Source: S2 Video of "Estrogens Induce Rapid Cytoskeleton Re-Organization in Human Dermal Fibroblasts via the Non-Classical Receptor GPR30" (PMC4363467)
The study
The authors culture primary human dermal fibroblasts, isolated from abdominal skin of female donors aged 28 to 41, and ask whether the estrogen 17β-estradiol (E2) acts directly on these cells, and through which receptor and signalling pathway.

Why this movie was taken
It is the untreated control for a companion movie (S1 Video) in which E2 is added. Cells were kept for 2 days in DS medium (serum stripped of steroids with charcoal, phenol-red-free medium), then filmed for 8 h in the same medium without E2. Transmitted-light time-lapse at 37°C and 5% CO2, with no fluorescent marker; cells were seeded at about 30% confluence. The methods give one image every 2 min and 4x4 partly overlapping fields joined into a mosaic; whether this wide strip is the whole mosaic is unsure. Single panel. No clock or scale bar is visible in the frames shown; the donor is not stated.

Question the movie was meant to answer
Over 8 h without added estradiol, does the shape of the fibroblasts change or not, for comparison with cells given the hormone?

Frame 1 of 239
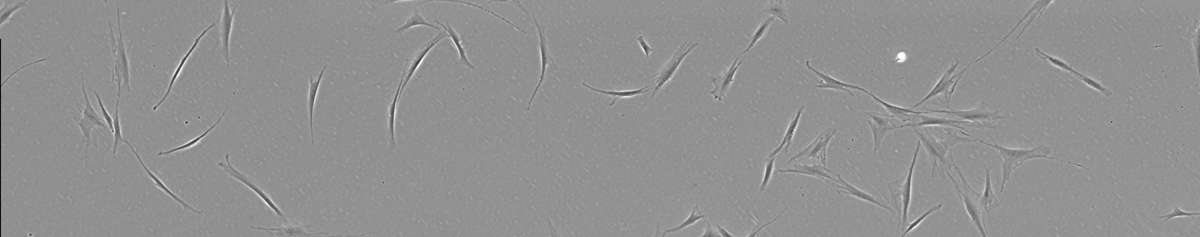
These are primary human dermal fibroblasts, the connective-tissue cells that make and remodel the collagen matrix of skin. On a flat dish, a fibroblast's outline reflects a balance: actin polymerisation pushes out protrusions, actomyosin stress fibres pull inward, integrin adhesions hold the ends down, and microtubules support long processes. Rho-family GTPases, fed by growth-factor and adhesion signals, set that balance, so a hormone acting on these pathways could alter shape within minutes to hours. Here no estradiol is added, and two days in steroid-stripped, phenol-red-free medium have removed most estrogenic input; the movie asks what shape the cells keep on their own.

At the start most cells are attached and polarised, drawn into slim bipolar spindles with tapering ends, which suggests tension along one axis and little lateral lamella. A minority are spread and multipolar, such as the thin cell in the close-up, whose concave edges between anchored tips are typical of a contractile cell held at a few adhesions. The cells are sparse, so most shapes are not imposed by crowding, but many are not alone: besides one large cluster there are smaller groups and several pairs that touch tip to tip. One rounded, highly refractile cell above the cluster has little attachment left; it may be dividing or dying, and a single frame cannot say which.

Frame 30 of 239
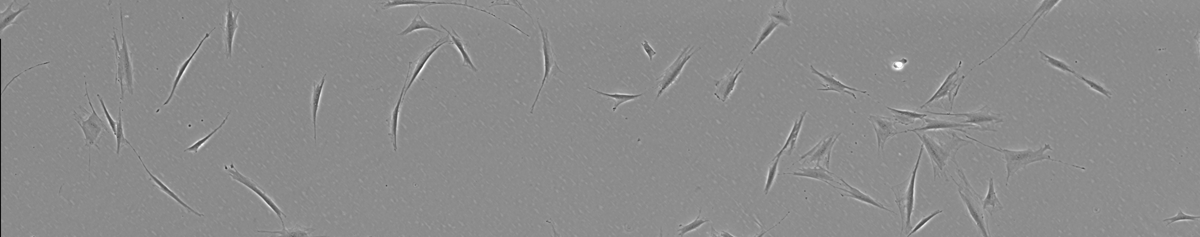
Without estradiol, the fibroblasts keep their slim, polarised form but are not static: several pull in long processes during this roughly one-hour interval, many of them in the first 20 minutes. At the edge of the cluster, two cells joined tip to tip part by frame 5; the tip on the cluster side recoils until about frame 9, its partner's tip draws back only a little, and both then barely move. In mid-field, a curved spindle lets go of its neighbour by about frame 10 and strengthens a side process, while its long opposite tail thins but still holds. Another spindle shortens steadily from one end, and a third lets a tail tip go between frames 20 and 30, leaving a dark remnant. Tip adhesions probably gave way under actomyosin tension, so the processes recoiled until tension and remaining adhesion balanced again. Contact repulsion could add to the separation of the pairs, and the many early releases leave handling at the start of filming possible.

The rounded cell looks two-lobed at frames 4 to 6, which could suggest division, but it is a single lumpy body again by frame 9. A thin, dark-spotted fringe lies along one side by frames 21 to 27, and a dark bulge pushes out of the opposite side by frame 28. This could be blebbing or a first attempt to re-attach; death and division both remain open.

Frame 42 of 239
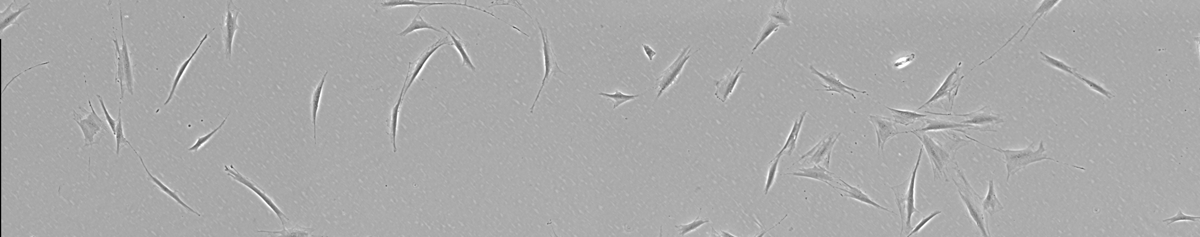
The untreated fibroblasts largely hold their spindle shapes over these roughly 24 minutes, while individual processes are still being withdrawn. The spread, multipolar cell in the close-up pulls in the far part of its long upper process, mostly by frame 36, leaving small dark remnants along its former path. Stepwise loss of adhesions under actomyosin tension, with bits of membrane or adhesion left on the dish, would produce this. Its body stays broad and anchored at other corners, so this is local retraction, not collapse. By frame 42 its margin facing the neighbouring spindles has become scalloped and brighter, probably actin-driven ruffling or a small new protrusion. The curved mid-field spindle now loses its long tail as well, mostly between frames 34 and 38. Retraction therefore continues beyond the start of filming, which makes early handling an incomplete explanation.

The refractile cell by the cluster puts out dark, flat extensions at both poles by frames 32 to 36, with one bright body between them, and by frame 42 that body is drawn out along the same axis. One body stretched between two extensions fits bipolar re-spreading better than blebbing and death; no separate daughters are resolved, so a division is not supported.

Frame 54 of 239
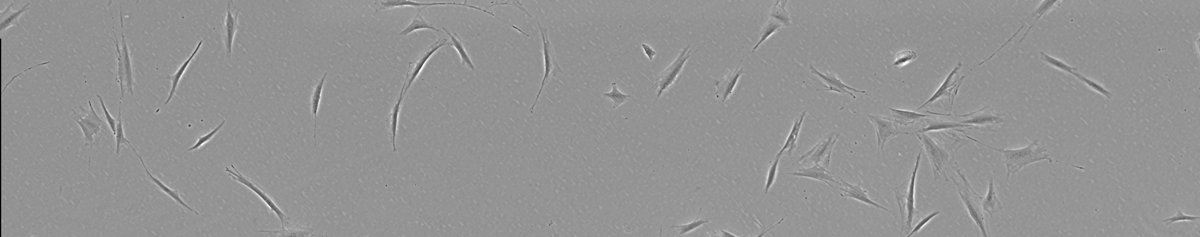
The untreated fibroblasts continue to shorten one process at a time while most keep a stable spindle shape. In the close-up, the slim cell pulls in its fine leading or trailing tip within the first 4 minutes, then holds nearly the same length. That quick step followed by a pause fits a weak tip adhesion letting go, with recoil stopping at a stronger one. The forked end of its neighbour barely moves, so its adhesions probably still balance the tension.

Elsewhere, an isolated upright spindle withdraws its lower tail in steps, mostly between frames 46 and 52, leaving a faint trace. A small cell in mid-field goes on drawing in its two main ends, but from about frame 44 it also pushes out a new arm at right angles to them, so it becomes compact and stellate. Retraction is here paired with new protrusion, probably the start of a change in its axis. Neither cell touches a neighbour, so contact repulsion is not needed to explain these retractions.

The refractile cell above the cluster loses much of its bright halo and opens a thin, ruffled lamella along one flank from about frame 44, with its dark body now lying flat along the opposite flank. This is spreading, probably driven by actin polymerisation, and it argues against death; two daughters are not resolved.

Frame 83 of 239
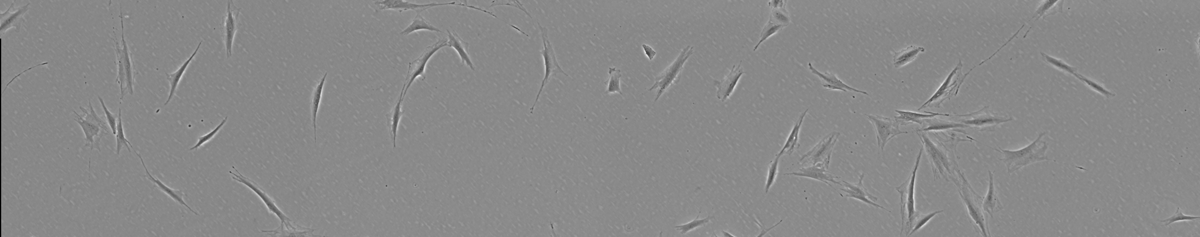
The rounded cell above the cluster goes on re-attaching: over about an hour without estradiol, it flattens into a short, broad spindle. Its thin, ruffled lamella has a dark, beaded edge around frames 58 to 62, the bright halo is largely gone by frame 69, and from frame 72 one pole draws out into a narrow tip. This looks like actin-driven spreading followed by polarisation, with new adhesions probably holding the advancing margin. Death is now unlikely, and since only one cell is evident, completed division is not supported either.

The slim cell in the close-up goes the other way. It withdraws its thin side branch between frames 64 and 69, and a short fork thins and lets go by about frame 75, leaving a dark remnant where the fork ended. It becomes more simply bipolar while its main ends hold, as expected if the weaker adhesions fail first. At the far edge of the cluster, a broad cell also loses the long thread that tied it to the other cells, which fades between about frames 68 and 83 and leaves a fragment behind. The stellate cell in mid-field gives up its two old ends, its newer arm widens and its body moves up into that arm as a wedge, so it is repolarising rather than shrinking. Shape turnover thus includes spreading as well as retraction, while most spindles persist.

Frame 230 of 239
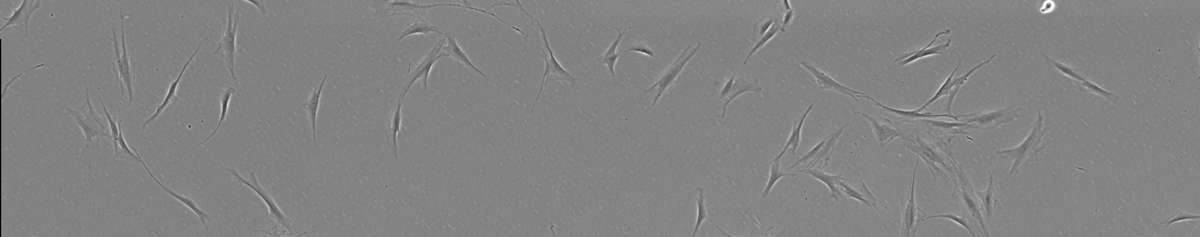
Over almost five more hours without estradiol, the untreated fibroblasts rebuild processes they had lost, and most are still elongated cells, although more of them now carry side branches. Total process length across the field climbs back to its starting level by about frame 190, so protrusion again keeps pace with contraction and adhesion loss. The two cells beside the cluster that had stood apart since the first minutes grow toward each other and rejoin tip to tip at about frames 182 to 186. The wedge-shaped mid-field cell broadens, becomes three-cornered by about frame 140, then sends a long arm along its new axis by frame 190.

In the close-up, a tail tip stays at nearly the same spot but its end is thinner and fainter, while the cell body above has broadened and shifted toward a second, growing process. A persistent tip adhesion, or a retraction fibre left on the dish, would explain this.

The re-spread cell above the cluster elongates, grows a thin process from about frame 116 and splits into a forked, nearly parallel pair of arms. No neighbour moves in, so this is one branched cell or, less surely, two daughters separating late. At the upper edge, a spread cell rounds up between about frames 195 and 207, as the long thread between it and a cluster cell snaps. It is still a single round body at frame 230. Rounding for mitosis and rounding after partial loss of adhesion look much alike (PMC10165398), so neither can be chosen here.

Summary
A fibroblast's shape depends on the balance between actin-driven protrusion, actomyosin tension and adhesion, which can shift at one process without changing the whole cell. At the start these hormone-deprived cells are mostly slim, polarised spindles. Over roughly the first 2 h (frames 1 to 60), several withdraw processes in quick steps with pauses, as expected if weak tip adhesions fail under tension; summed process length across the field falls by about 15%. Two joined cells by the cluster separate within 10 min and rejoin at about 6 h (frames 182 to 186). A mid-field spindle draws in both ends, becomes compact and stellate by about 1 h 45 min, and later lengthens again along a new axis. The rounded cell above the cluster starts to re-attach at about 1 h (frames 28 to 36), opens a lamella from about 1 h 25 min and is flat by about 2 h 15 min. From about 4 h 30 min (frame 136) many cells extend, and process length is back at its starting level by about 6 h. Others have broadened, branched or turned, and one cell at the upper edge rounds up at about 6 h 30 min. Individual shapes turn over, while elongated forms stay in the majority.

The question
Without added estradiol, individual fibroblasts change shape, and the population shortens for a time and then recovers, so there is no obvious lasting shift: most cells are elongated in frame 1 and still elongated in frame 230, if somewhat more branched. The movie therefore answers its own question fairly clearly, though it does not show static cells. As a comparison it answers only partly. In the companion movie with hormone, the same measure stays within about 4% of its start and shows no such early dip; but these are single fields with different cell densities, and they cannot show a cause or reveal the receptor. Early retraction in the control means that shortening alone could not be credited to hormone, and an end-point image would miss the dip.

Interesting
1. Untreated cells shorten early and lengthen later. This could be recovery from handling or temperature change, or ordinary motility cycles. The hormone-treated cells were also filmed from the time of an addition yet show no dip, which makes handling alone less likely, unless the hormone counters it or the dishes differed. Confidence in the pattern is fairly high, in the cause low. Test: track cell lengths in replicate fields after a longer pre-filming rest, with and without a mock medium addition.

2. The rounded cell re-spreads and later forks into two nearly parallel arms, with no neighbour moving in. It may be one branched cell, or two daughters that separate late; it looked two-lobed for a few minutes near the start. Confidence in re-spreading is high, in division low. Another cell rounds up late and has not divided or re-spread by the end. Test: trace lineage with a chromatin label and a death dye.

3. Contacts break and re-form at the same places. One pair right of the cluster opens a gap, bridged at most by a faint strand, at about 45 to 70 min and closes it by about 1 h 45 min; the pair by the cluster takes about 6 h. A retraction fibre left between the tips may guide regrowth, and cadherin adhesion may hold the renewed contact. Confidence in the re-joining is high, in mechanism low. Test: label membrane to follow the fibres, stain junctions after filming, or block N-cadherin and score re-joining.

